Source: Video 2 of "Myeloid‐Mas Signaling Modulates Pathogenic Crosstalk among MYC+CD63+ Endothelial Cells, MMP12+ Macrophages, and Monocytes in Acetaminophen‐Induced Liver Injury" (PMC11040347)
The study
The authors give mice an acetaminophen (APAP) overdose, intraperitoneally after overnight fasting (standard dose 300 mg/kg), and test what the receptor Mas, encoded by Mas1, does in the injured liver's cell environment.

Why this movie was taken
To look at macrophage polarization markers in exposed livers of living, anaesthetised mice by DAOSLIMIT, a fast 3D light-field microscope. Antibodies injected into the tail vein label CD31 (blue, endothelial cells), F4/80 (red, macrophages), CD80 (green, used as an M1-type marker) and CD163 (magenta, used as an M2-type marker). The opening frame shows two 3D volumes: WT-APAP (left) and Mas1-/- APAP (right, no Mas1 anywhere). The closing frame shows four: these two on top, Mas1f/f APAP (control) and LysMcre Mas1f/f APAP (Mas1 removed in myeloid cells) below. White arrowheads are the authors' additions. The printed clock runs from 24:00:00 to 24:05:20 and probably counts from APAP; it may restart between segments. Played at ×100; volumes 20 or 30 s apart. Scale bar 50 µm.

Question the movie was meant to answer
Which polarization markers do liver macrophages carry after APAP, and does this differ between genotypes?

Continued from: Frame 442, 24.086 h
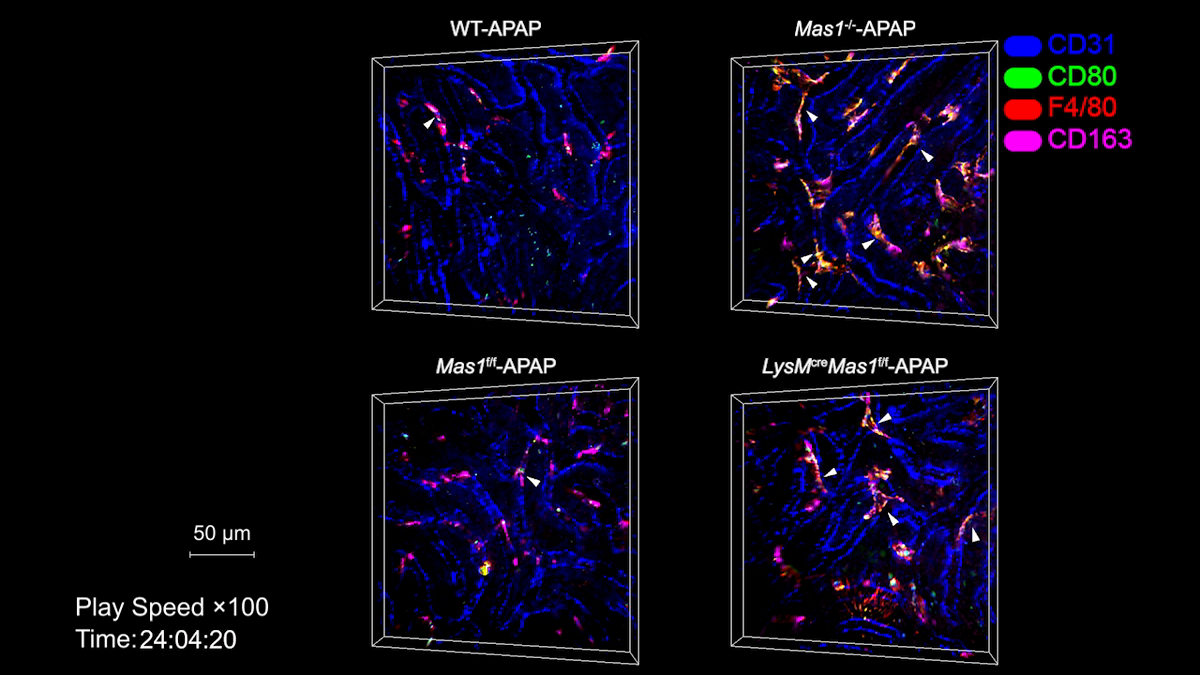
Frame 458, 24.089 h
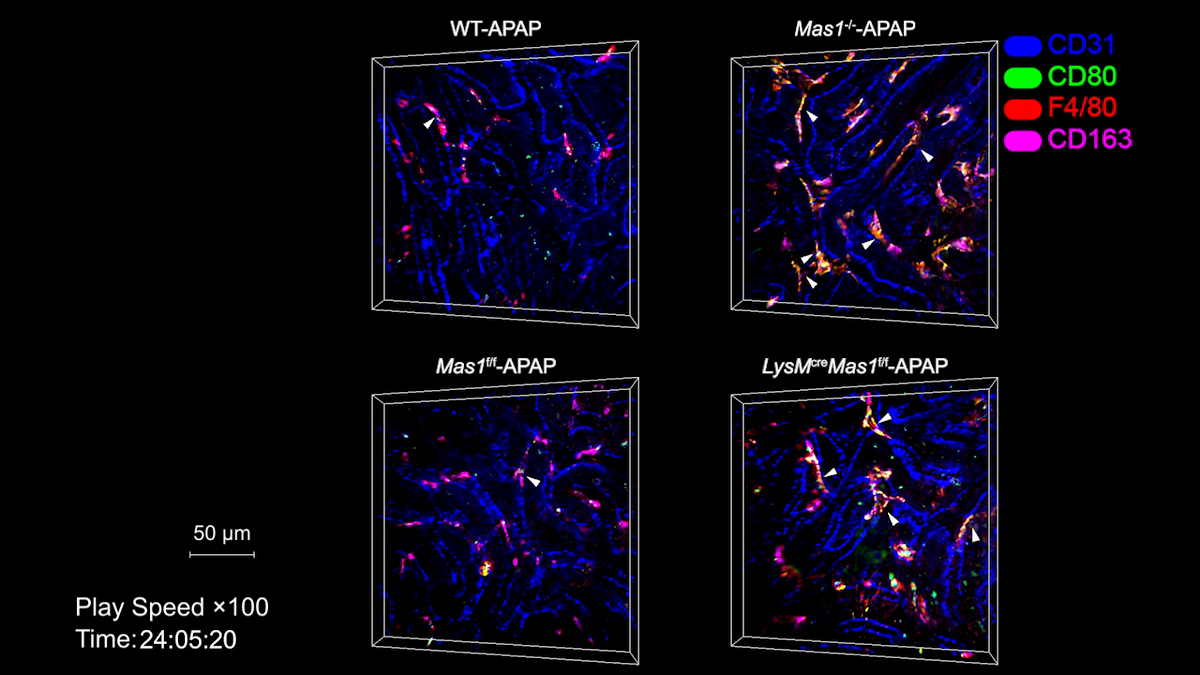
The macrophages finish the recording where they began, still lodged along the sinusoids, and the marker contrast holds: many cells in both knockouts carry CD80 with F4/80 and CD163, while most WT and Mas1f/f cells show little CD80.

In the myeloid knockout, CD80 signal strengthens over the last minute, mostly the final 20 to 40 s, on the Y-shaped cell, upper branched group and curved band. Bleaching, antibody loss or shedding cannot easily explain a dimming that reverses. A diffuse CD80-channel haze and scattered specks brighten together with the cells, while the fan of streaks fades, so the whole field is probably being sampled differently after a slight tissue shift or reconstruction change. Polarization within a minute is very unlikely.

WT specks peak about 20 s into this interval and fall back to near their number at its start, while myeloid-knockout specks roughly double, so speck number fluctuates and says little about Mas. CD80's presence on the main knockout macrophages is therefore more trustworthy than its momentary brightness.

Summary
In APAP-injured liver, macrophages sit along CD31-lined sinusoids, where they can sense damage, clear debris and direct inflammation or repair. From the first volume (24:00:00), genotypes differed. WT macrophages carried F4/80 with CD163 and little CD80, while Mas1-/- macrophages were bulkier, branched and crowded, with about five times the area, and most combined CD80 with both. Turning the volumes (24.023-24.031 h) kept these markers together on most main cells. The lower pair (uncovered 24.031-24.036 h) repeated the contrast: Mas1f/f resembled WT, and LysMcre Mas1f/f macrophages added CD80, but were no more numerous than in their control. Through each live segment, to 24:05:20, macrophages stayed anchored, moving only with a tissue drift of about 1 µm, with no visible crawling, division or change of identity. In the myeloid knockout, CD80 nearly halved over about three minutes and then partly recovered, probably through tissue shift or reconstruction. The marker state therefore seems established before imaging. Mas in myeloid cells probably restrains CD80 without abolishing CD163.

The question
The movie answers partly. After APAP, most WT and Mas1f/f macrophages carry F4/80 with CD163, an M2-type pattern, with rare CD80: in the first volumes CD80-rich cells make up at most 1% and 10% of macrophage area. In Mas1-/- and LysMcre Mas1f/f they make up about 95% and 84%, often keeping CD163, so they look mixed rather than cleanly M1. Frames at 24.000 h (first pair), 24.037 h (lower pair) and 24.089 h (all four) show this; the turning views make chance overlap less likely. One field per genotype and no uninjured or antibody controls limit the claim, and these proportions come from rendered display brightness. F4/80 lying over CD31 can mimic CD163 in this display, although the signal fills the cell bodies and drops just outside them, as true CD163 would. Five minutes cannot show when polarization arose, and the markers do not establish function.

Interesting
1. CD163 persists alongside CD80, sometimes unevenly: CD163 dominates the tip of the Y-shaped knockout cell. This could be a transitional state, local membrane domains or touching cells. I am fairly confident of mixed staining, less so of single-cell identity. Flow cytometry or single-cell RNA sequencing with CLEC4F, TIM4, Ly6C and CCR2, plus confocal imaging, would test this.

2. Crowding appears in Mas1-/- but not in the myeloid knockout. Mas on non-myeloid cells might limit injury or recruitment, but field choice could explain it, and WT and Mas1f/f also differ. The authors' counts in companion recordings (Supplemental Videos 1 and 3) show more Ly6C monocytes than in the matched control for most of the half hour in both knockouts, so extra recruitment is not special to whole-body loss. Confidence is low. Zone-matched whole-lobe counts, injury measurements and bone-marrow chimeras would help.

3. Compact CD80-rich spots low in F4/80 build up late in the myeloid knockout (24.060 and 24.089 h), and most specks there hold their places between volumes. They could be arrested neutrophils, which LysMcre also targets and which the companion recording counts at about 6-16 per field against 1-4 in Mas1f/f. Other leukocytes, fragments, accumulating antibody or artefact also fit; WT gains specks too, and the speckled rings share one position in three livers, so they are probably optical. Confidence is low. Ly6G and CD41 labelling, isotype controls and macrophage- versus neutrophil-restricted deletion would distinguish these.

